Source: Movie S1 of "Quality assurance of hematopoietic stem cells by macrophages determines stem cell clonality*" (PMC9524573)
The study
The authors use live imaging of zebrafish embryos to study macrophages and newly formed hematopoietic stem and progenitor cells (HSPCs) in the caudal hematopoietic tissue (CHT), a vascular plexus in the tail where HSPCs lodge after leaving the dorsal aorta.

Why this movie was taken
It is part of the basic description of macrophages and HSPCs in the embryonic niche, and is the video of a time lapse shown as stills in a main figure. The embryo carries two transgenes, mpeg1:mCherry (macrophages, evidently shown in magenta) and runx1+23:EGFP (HSPCs, evidently shown in green), and is about 72 hours post-fertilization. No knock-down or drug treatment is mentioned. There is one panel with both channels merged; pale or white areas are where the two signals overlap in the image. The movie has 129 frames. No clock or scale bar is visible in the frames seen, and the frame interval and total duration are not given.

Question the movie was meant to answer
How do macrophages and HSPCs behave relative to one another in the niche over time?

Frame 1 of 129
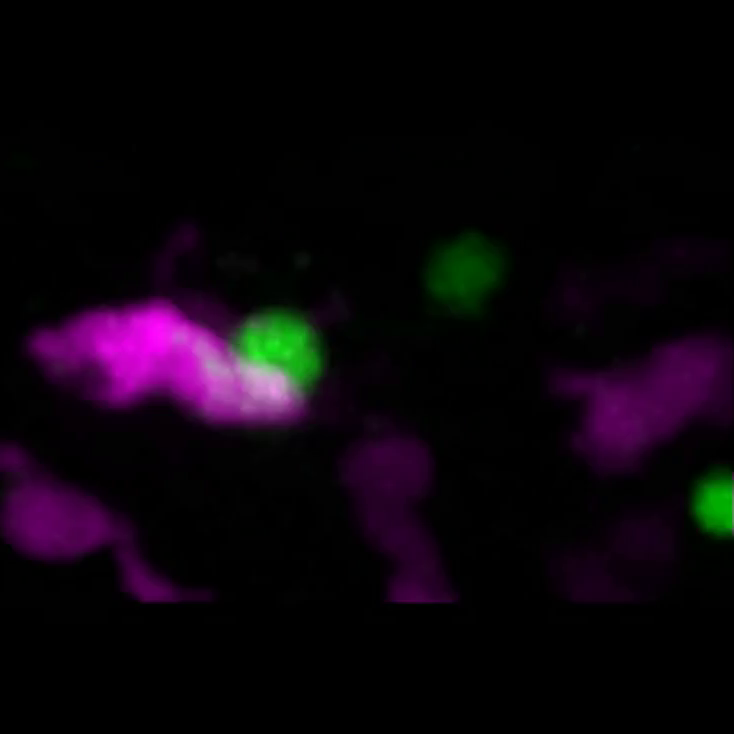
In the caudal hematopoietic tissue, newly arrived HSPCs lodge among the endothelial cells of a venous plexus, where other work shows stromal contacts support their survival and division. Macrophages patrol the same spaces, extending protrusions, sampling cell surfaces and engulfing dying cells or debris. Here mpeg1:mCherry fills the macrophages and runx1+23:EGFP the HSPCs, so the movie can test whether their meetings are brief bumps, sustained contacts, or end in material transfer or engulfment.

One macrophage is already pressed against an HSPC. Its elongated body leads into a broad end that cups the lower side of the stem cell, while the HSPC stays round, bright and smooth-edged, with no blebbing or fragmentation to suggest it is dying. The two reporters overlap at the contact and also some way back along the macrophage, beyond the HSPC's outline. The macrophage may therefore already hold EGFP-bearing material from this or another cell, though two cells stacked in depth could give the same overlap.

Two other HSPCs sit without visible macrophage contact, one of them dimmer, through lower expression or greater depth. The surrounding macrophages are stretched or bear processes, shapes typical of motile, probing cells, but a single frame cannot show which are moving.

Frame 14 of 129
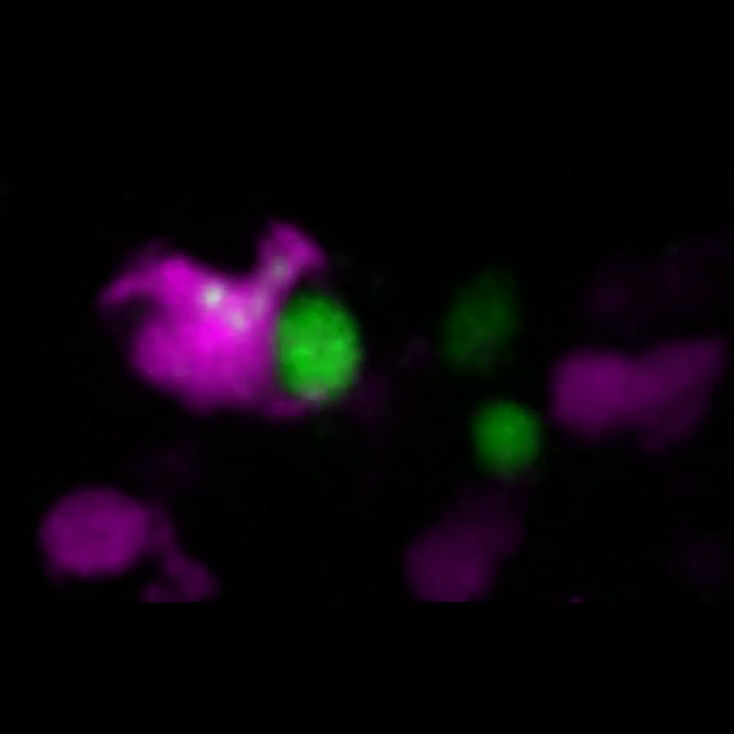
The macrophage is keeping hold of its HSPC and reworking its grip, so this is a sustained contact and not a bump. Its long body shortens and broadens, the contact shifts from beneath the HSPC to its flank, and an arm rises beside the HSPC's upper edge, probably by actin-driven protrusion. The pair shifts slightly together.

The HSPC stays intact, slightly oval and bright, and the overlap across it largely clears, so that part was probably stacking or a passing wrap. Discrete EGFP-positive spots instead emerge within the macrophage, first near the interface and then deeper, strengthening the case that it carries HSPC-derived material, probably in phagosomes. Whether that came from this partner is open: no fragment is seen pinching off, and the macrophage may have held it beforehand.

Another HSPC travels inward past a second macrophage, whose extended process meets or nearly meets it before they separate and the macrophage becomes more compact. Not every encounter becomes prolonged engagement.

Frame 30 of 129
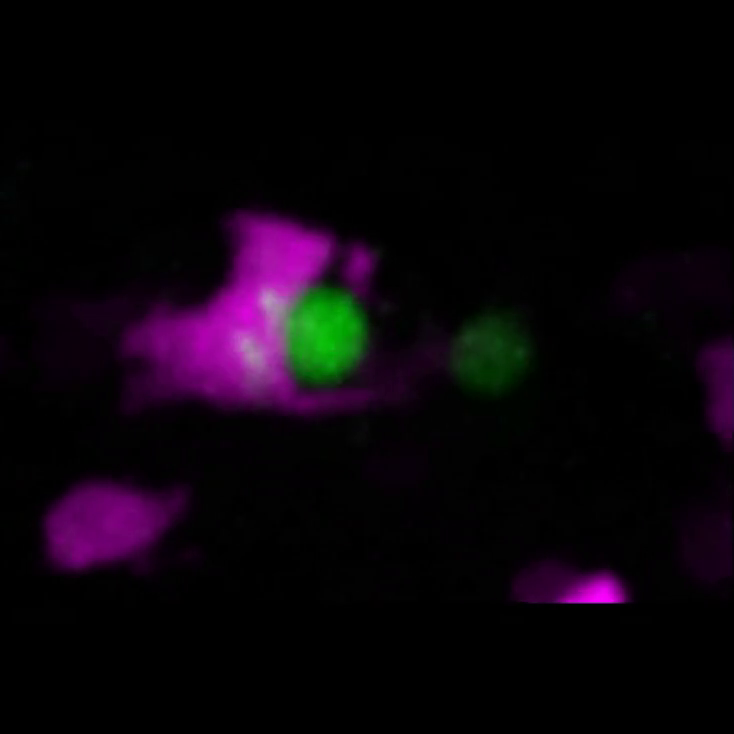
The macrophage is enlarging its embrace without engulfing the HSPC. Its upper arm broadens into a lobe that reaches over the HSPC, with a small process ending up on the far shoulder, probably still joined to the arm out of plane. A thin process also slides beneath and beyond the HSPC, while the rear pulls in and then spreads again. The grip is thus continually remodelled, probably by actin-driven protrusion, while the HSPC stays nearly in place, round, bright and about the same size. That argues against a dying cell being consumed and fits surface probing or anchoring.

The EGFP-positive spots persist and shift from the upper body and arm base to a band along the interface. They behave like mobile vesicles, but neither visibly form from this HSPC nor clearly accumulate, so their origin remains open.

Elsewhere, the smaller free HSPC is gone by frame 16. In that same frame an EGFP-positive cell of similar size overlaps a macrophage on the other side of the pair, and it has left by frame 17. It could be the same HSPC or another one, but either way it was probably carried by flow, so its meeting with that macrophage lasts no more than a frame or so. The dim HSPC drifts and rounds up, and the neighbouring macrophage withdraws, so only the original pair stays engaged.

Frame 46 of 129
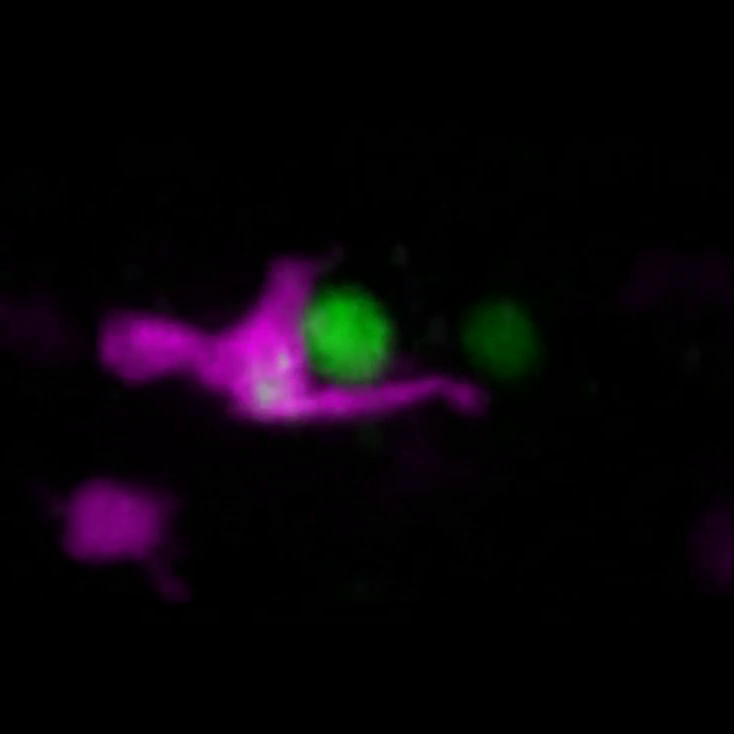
The macrophage is trading its broad embrace for a two-way stretch while keeping hold of the HSPC. Its upper lobe narrows and withdraws, and the far-shoulder process shrinks away with it, supporting the idea that the two were joined. Below, the thin process advances beneath the HSPC toward the dimmer one. Its tip first looks isolated, then forms a continuous strand with the body, so it was probably partly out of plane and not a shed fragment. It comes close to the second HSPC, but no stable contact is evident. The rear meanwhile extends into a knob behind a narrow neck, probably through local actin protrusion and cortical contraction.

The held HSPC shifts slightly toward its neighbour but remains round and bright, further weakening the case for whole-cell engulfment. The EGFP-positive spots gather low in the macrophage, near the base of the process. They look like moving intracellular cargo, but no visible pinching from the HSPC establishes their source.

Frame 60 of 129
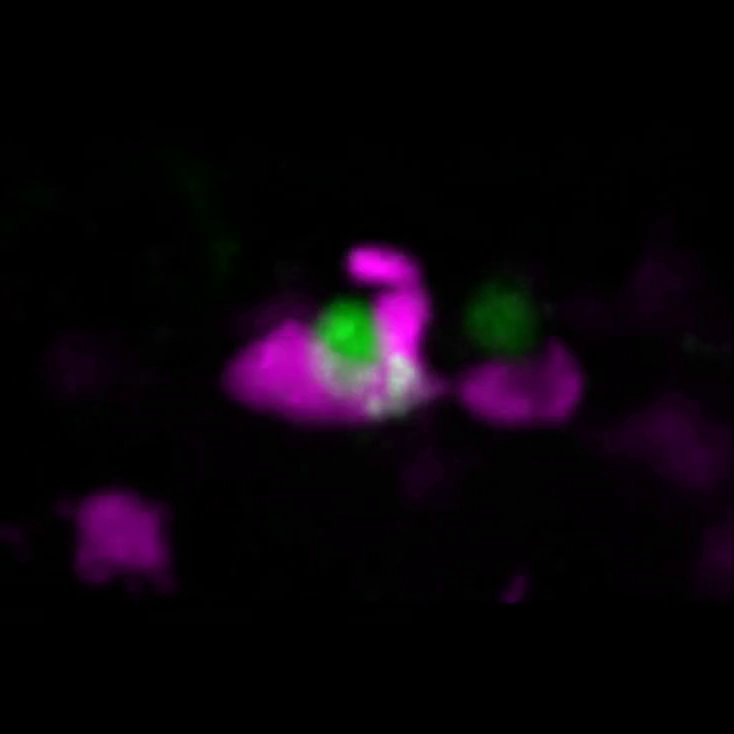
The macrophage switches from flanking its HSPC to wrapping it from the opposite side. The old upper arm retracts by about frame 51 as overlap appears on the HSPC's far flank, consistent with macrophage cytoplasm sliding across or behind it. The change then quickens: the rear draws forward into a compact body, and a new arm climbs the far side and hooks over the top by frame 60, probably through rear actomyosin contraction and front actin assembly.

The HSPC itself barely changes. More of it is overlapped by the macrophage, but its own EGFP still forms one smooth, rounded profile of about the same diameter as at frame 46. The macrophage is therefore covering an intact cell, and nothing yet shows the HSPC being broken up or reduced. The EGFP-positive spots move forward beneath the HSPC with the macrophage's body, fitting internal cargo of still unknown origin.

The leading process swells into a lobe that cups the dimmer HSPC's underside while staying joined to the body by a narrowing neck. One macrophage is therefore probably touching two HSPCs at once.

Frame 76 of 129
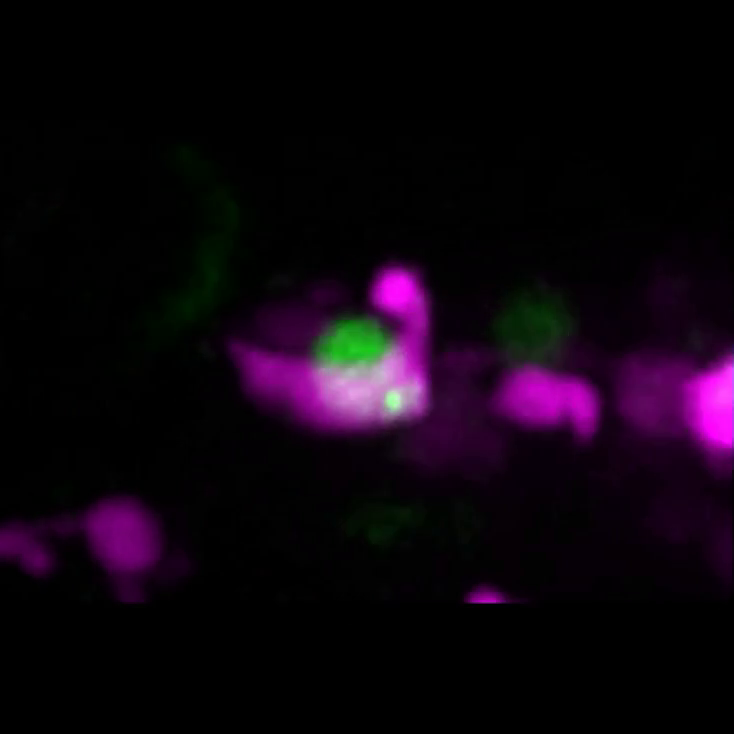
The macrophage deepens its hold on the HSPC while its EGFP-positive cargo becomes concentrated. Macrophage overlap spreads over the HSPC's lower side, so only a broad cap stays uncovered. The HSPC has not shrunk, however: its EGFP still traces a whole, rounded cell through the covered part. The macrophage is thus sliding across an intact HSPC, or cupping it, and completed engulfment is not shown. The smaller spots give way to one bright focus at the macrophage's front base, suggesting vesicle clustering or fusion, or one vesicle coming into focus; its origin is still unproven. The hooked arm shortens into a knob, and late on the rear draws out to a point.

The strand to the lobe beneath the dimmer HSPC thins and fades but can still be followed to about frame 71; after that a faint, out-of-focus macrophage lies across the gap and makes it hard to tell apart. The lobe meanwhile persists, compacts and grows its own hook. It most likely remains the far end of the original macrophage's process, although a brief detachment cannot be excluded. Another macrophage moves in beyond it, briefly showing a thin process toward the dimmer HSPC.

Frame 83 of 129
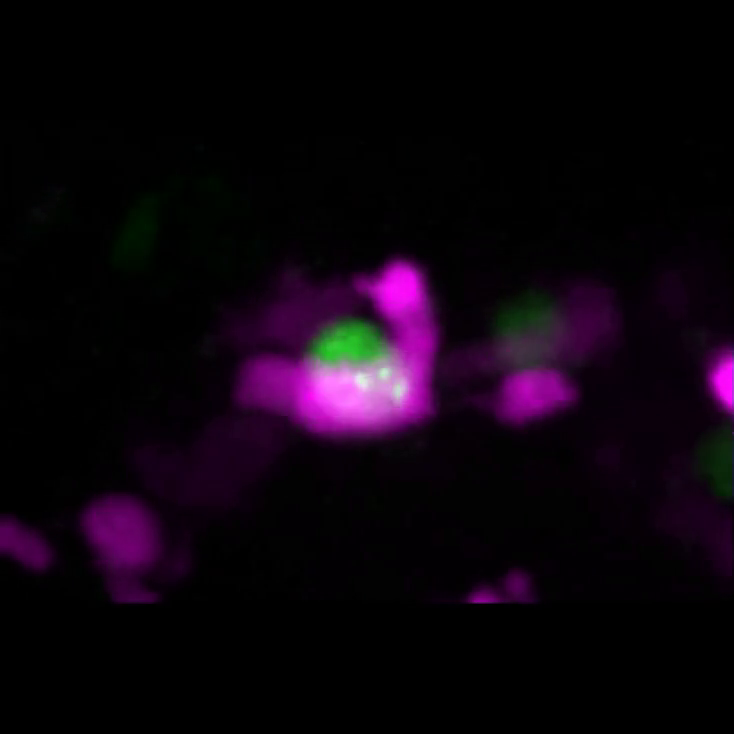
The macrophage keeps its hold on the HSPC while its EGFP-positive cargo disperses. The single focus elongates, then resolves into several small spots by frame 83, some of them lying over the HSPC's profile. Clustered vesicles moving apart fits this best, though fission or a focus shift is possible. The HSPC's uncovered cap barely changes, so the wrap has stalled, and its EGFP outline stays whole. The macrophage's pointed rear shortens to a blunt stub as its body rounds and brightens beneath the HSPC, probably through rear contraction. Its arm thickens and the knob briefly sends a pointed process over the HSPC, suggesting continued probing. A much fainter macrophage region with a ruffled edge also lies against the HSPC's open shoulder, either a second, deeper macrophage or an out-of-focus sheet of the first.

A thin strand again links the body to the lobe under the dimmer HSPC, supporting tethering by one cell, and the lobe loses its hook and compacts. Meanwhile a fainter macrophage passes behind it and spreads up the dimmer HSPC's far flank within a few frames. Overlap appears on that HSPC's lower side, suggesting a new contact, or stacking in depth.

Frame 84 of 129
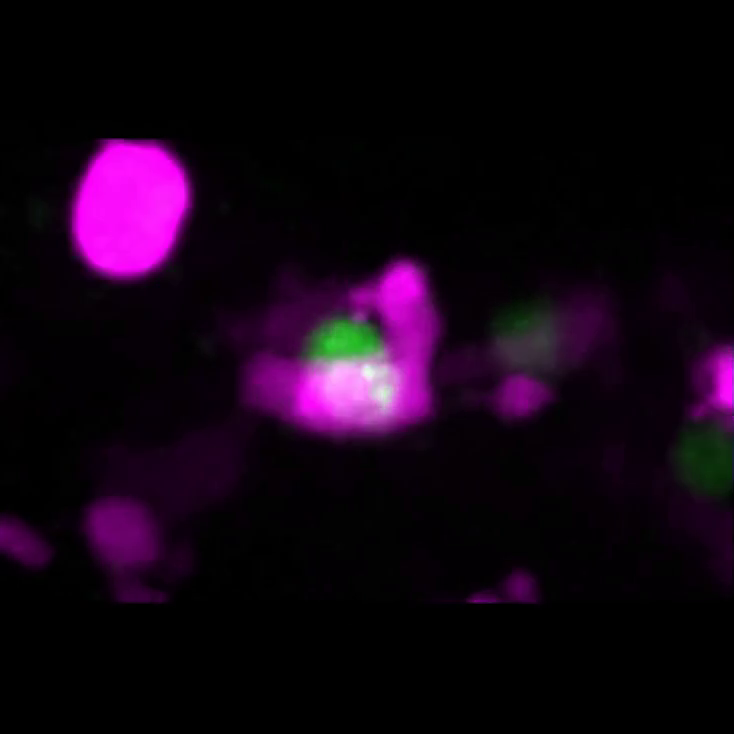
A large, rounded mCherry-bright cell arrives near the engaged pair within a single frame interval, with no trace of it there before. Crawling macrophages here have changed position gradually, so this one was probably carried in by blood flow and has paused or lodged in a plexus vessel. Faint, smeared EGFP-positive objects have crossed the same space earlier, each for about a frame (frames 52, 59, 76 and 83), as fast-moving circulating cells would look, which supports a flowing vessel there. The newcomer's smooth outline without protrusions fits a cell in suspension, but it reaches the edge of the field, so rapid entry from just outside, or from another depth, remains possible. It is clearly wider than the HSPC, but its saturated signal may exaggerate its size and hides any cargo.

The original macrophage does not visibly respond. It keeps its cup around the HSPC, which remains intact, while the arm's fine process bends down toward the uncovered cap and the EGFP-positive spots draw closer together. The lobe beneath the dimmer HSPC contracts further. Whether the newcomer stays will distinguish lodging from passing through.

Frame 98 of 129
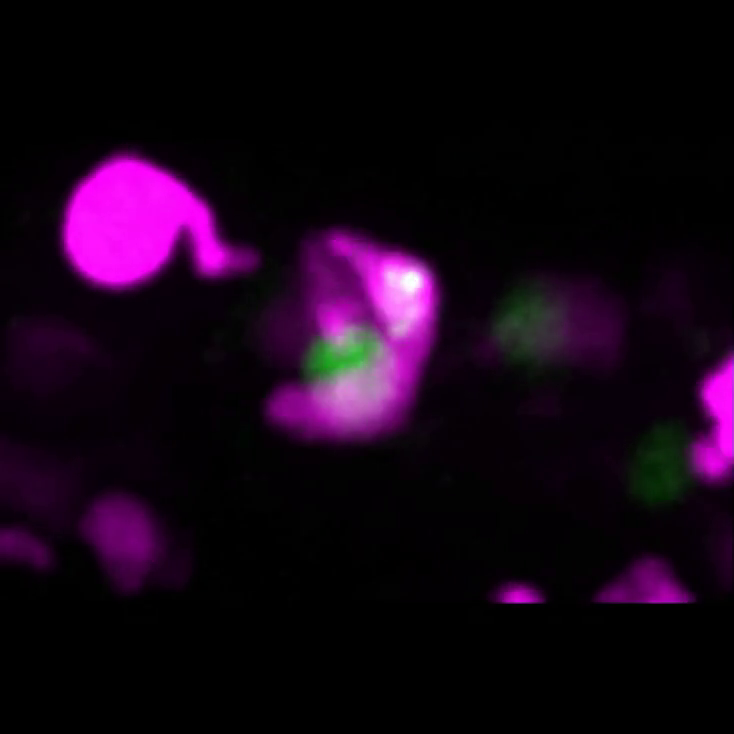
The macrophage shifts its body and EGFP-positive cargo from beneath the HSPC into the arm beside it without letting go. Its rear rapidly stretches into a long tail by frame 86, then retracts after about frame 91. Meanwhile the arm thins, hooks over and swells as spots climb it, gathering near its top by frame 98. Actomyosin contraction probably drives cytoplasm and vesicles forward. Because the spots move well away while the HSPC stays put, they are now convincingly macrophage cargo, though their source remains unknown. A new process then descends onto the HSPC's upper side, narrowing the exposed cap to a band; the HSPC is gripped from both sides but not visibly fragmented.

The large newcomer stays and extends a bent process toward the pair, without clear contact. It has therefore lodged and begun probing. The lobe beneath the dimmer HSPC shrinks toward the original macrophage and vanishes, fitting retraction of a tethered process. The fainter macrophage remains at that HSPC's flank.

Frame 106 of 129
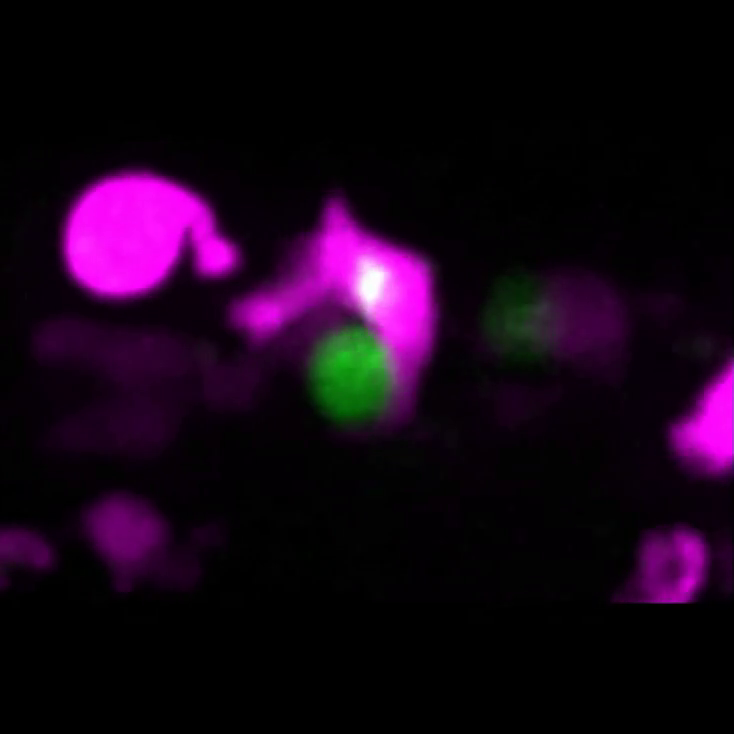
The macrophage releases most of its grip, and the HSPC emerges whole. The foot beneath the HSPC retracts first, then the overlap recedes steadily across its lower half while the process pressing from above withdraws. By frame 106 the HSPC is round, smooth and evenly bright, and held mainly along one flank, with nearly the diameter it had at frame 46. This confirms that the macrophage was covering the HSPC and not consuming it.

The macrophage's contents shift into its upper body, probably by rear contraction. From frame 103 it sends a new arm away from the HSPC toward the large newcomer, whose own process shortens; they do not clearly touch. The EGFP-positive cargo gathers into one focus nearer the HSPC that now outshines the HSPC, whereas at frame 46 the two were about equally bright. The cargo may be more tightly packed or may have gained material. The HSPC is only about a tenth dimmer than at frame 46, which bleaching could explain, so any transfer was small.

Another HSPC, beside a macrophage since about frame 83, moves inward from frame 99 and is gone by frame 103, so that encounter ended in separation. The dimmer HSPC keeps its neighbour.

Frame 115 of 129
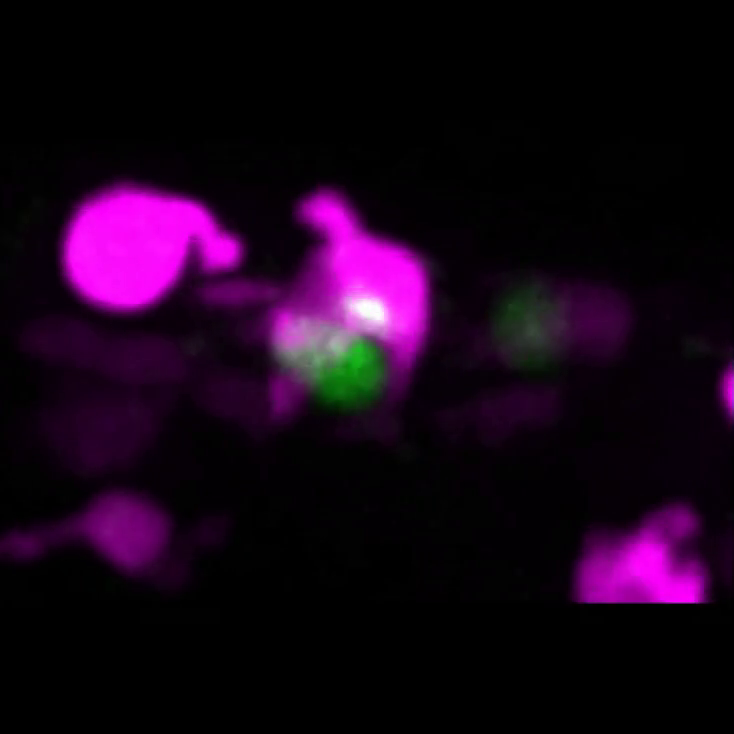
The macrophage takes a new hold on the HSPC soon after releasing it. First its arm toward the large newcomer shortens, while the spike at its top lengthens into a hooked knob and a thin foot curls beneath the HSPC's near side. From about frame 112 overlap spreads quickly over the opposite flank, leaving only a smaller bright cap uncovered by frame 115, probably as actin-driven protrusion closes around both sides.

This time the HSPC itself changes shape. From about frame 111 its round profile becomes angular, and by frame 115 it is drawn out into an oval under the spreading macrophage. The EGFP of the pair rises very little, so this is mainly the same cell being deformed and not a second EGFP-bearing cell moving in. The macrophage is probably pulling or squeezing it, although the start of division is possible; no furrow or pinching is clear. The bright cargo focus persists and moves down to the interface, still distinct from the HSPC.

The newcomer stays lodged, and the dimmer HSPC keeps its neighbour. Farther away, one macrophage leaves as another, knobbly one spreads into view.

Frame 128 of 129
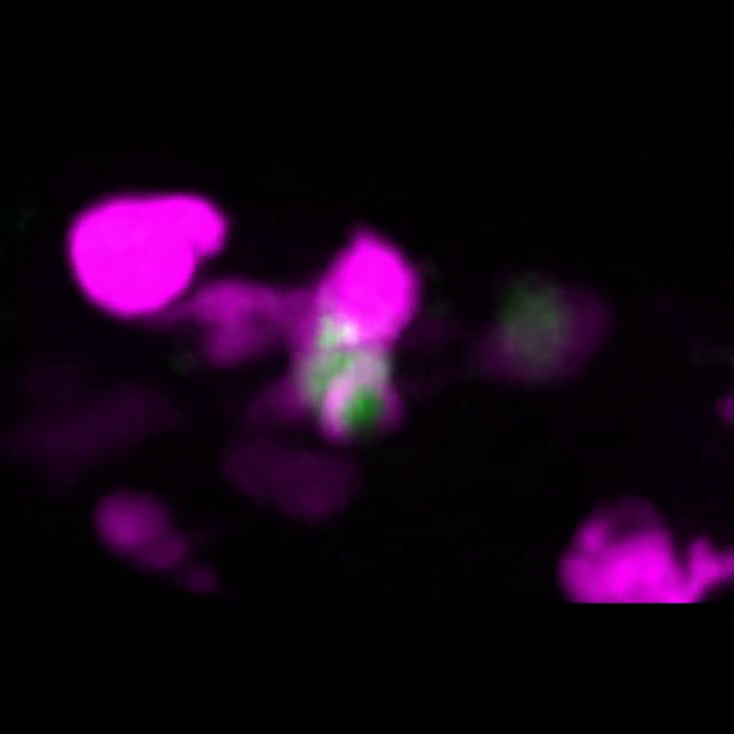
The macrophage squeezes the HSPC and then wraps it until almost none is uncovered, but the HSPC stays one whole cell. At frames 116-117 it is stretched to about one and a half times as long as wide, with two slight lobes beneath a band of macrophage cytoplasm. It recoils to a compact shape by about frame 120. Such quick recovery, with no separation of the lobes, fits squeezing and argues against division. Feet then close in beneath and macrophage cytoplasm streaks across it, so by frame 128 most of it is overlapped. Its EGFP nevertheless keeps a single, smooth, fairly even outline, so the patchiness belongs to the macrophage covering it and there is no sign of break-up. Enclosure of an intact cell remains possible.

The cargo makes its closest approach here. At frame 119 an EGFP-bright rod reaches from the macrophage onto the HSPC's edge; by frame 121 there are two spots, one still over that edge, and by frame 122 both lie together in the macrophage. This could be a piece of HSPC drawn in, or macrophage vesicles passing over the HSPC and back; no pinching is resolved.

The macrophage retracts its top knob, probably committing cortex to the grip. The newcomer folds in its process as a fainter strand of macrophage cytoplasm widens between it and the pair. The dimmer HSPC's neighbour slides further across it.

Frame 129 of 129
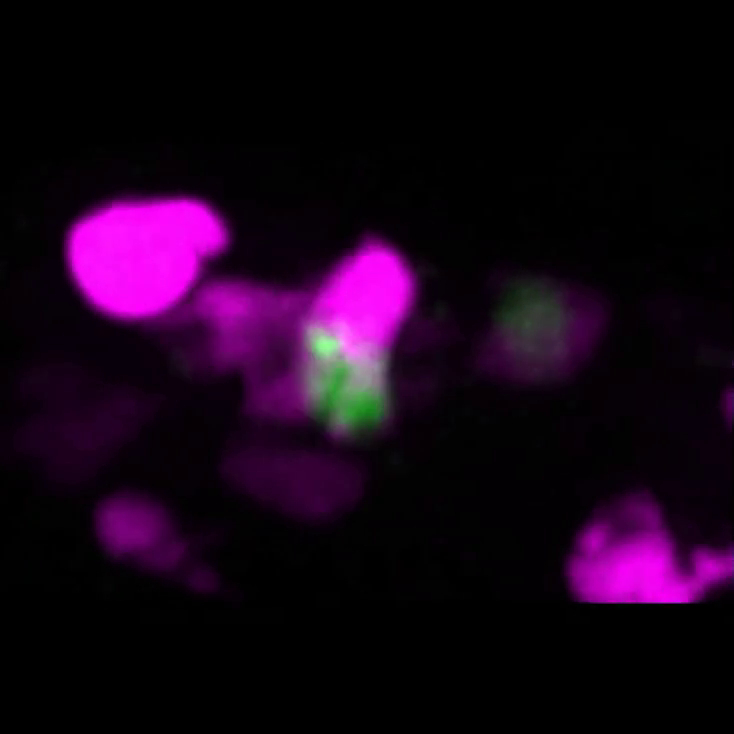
The macrophage eases part of its wrap in the last interval, so the near-complete covering was at least partly reversible. The strand of macrophage cytoplasm crossing the HSPC's lower half is gone, and more of the HSPC lies uncovered. The HSPC's own EGFP hardly changes: it remains a single, fairly even profile of normal size, slightly squared at its edges, as expected of an intact cell still being pressed. The macrophage's body narrows and leans over the HSPC, probably by cortical contraction.

The two cargo spots give way to one bright focus at the body's edge, on the HSPC's shoulder, with less mCherry over it. It may have shifted to the cell margin, or may now lie outside it; transfer in either direction is unproven. A fainter macrophage region spreads down toward the HSPC's flank.

The movie thus ends with a prolonged, repeatedly remodelled engagement of an intact HSPC, in which neither completed engulfment nor release is shown.

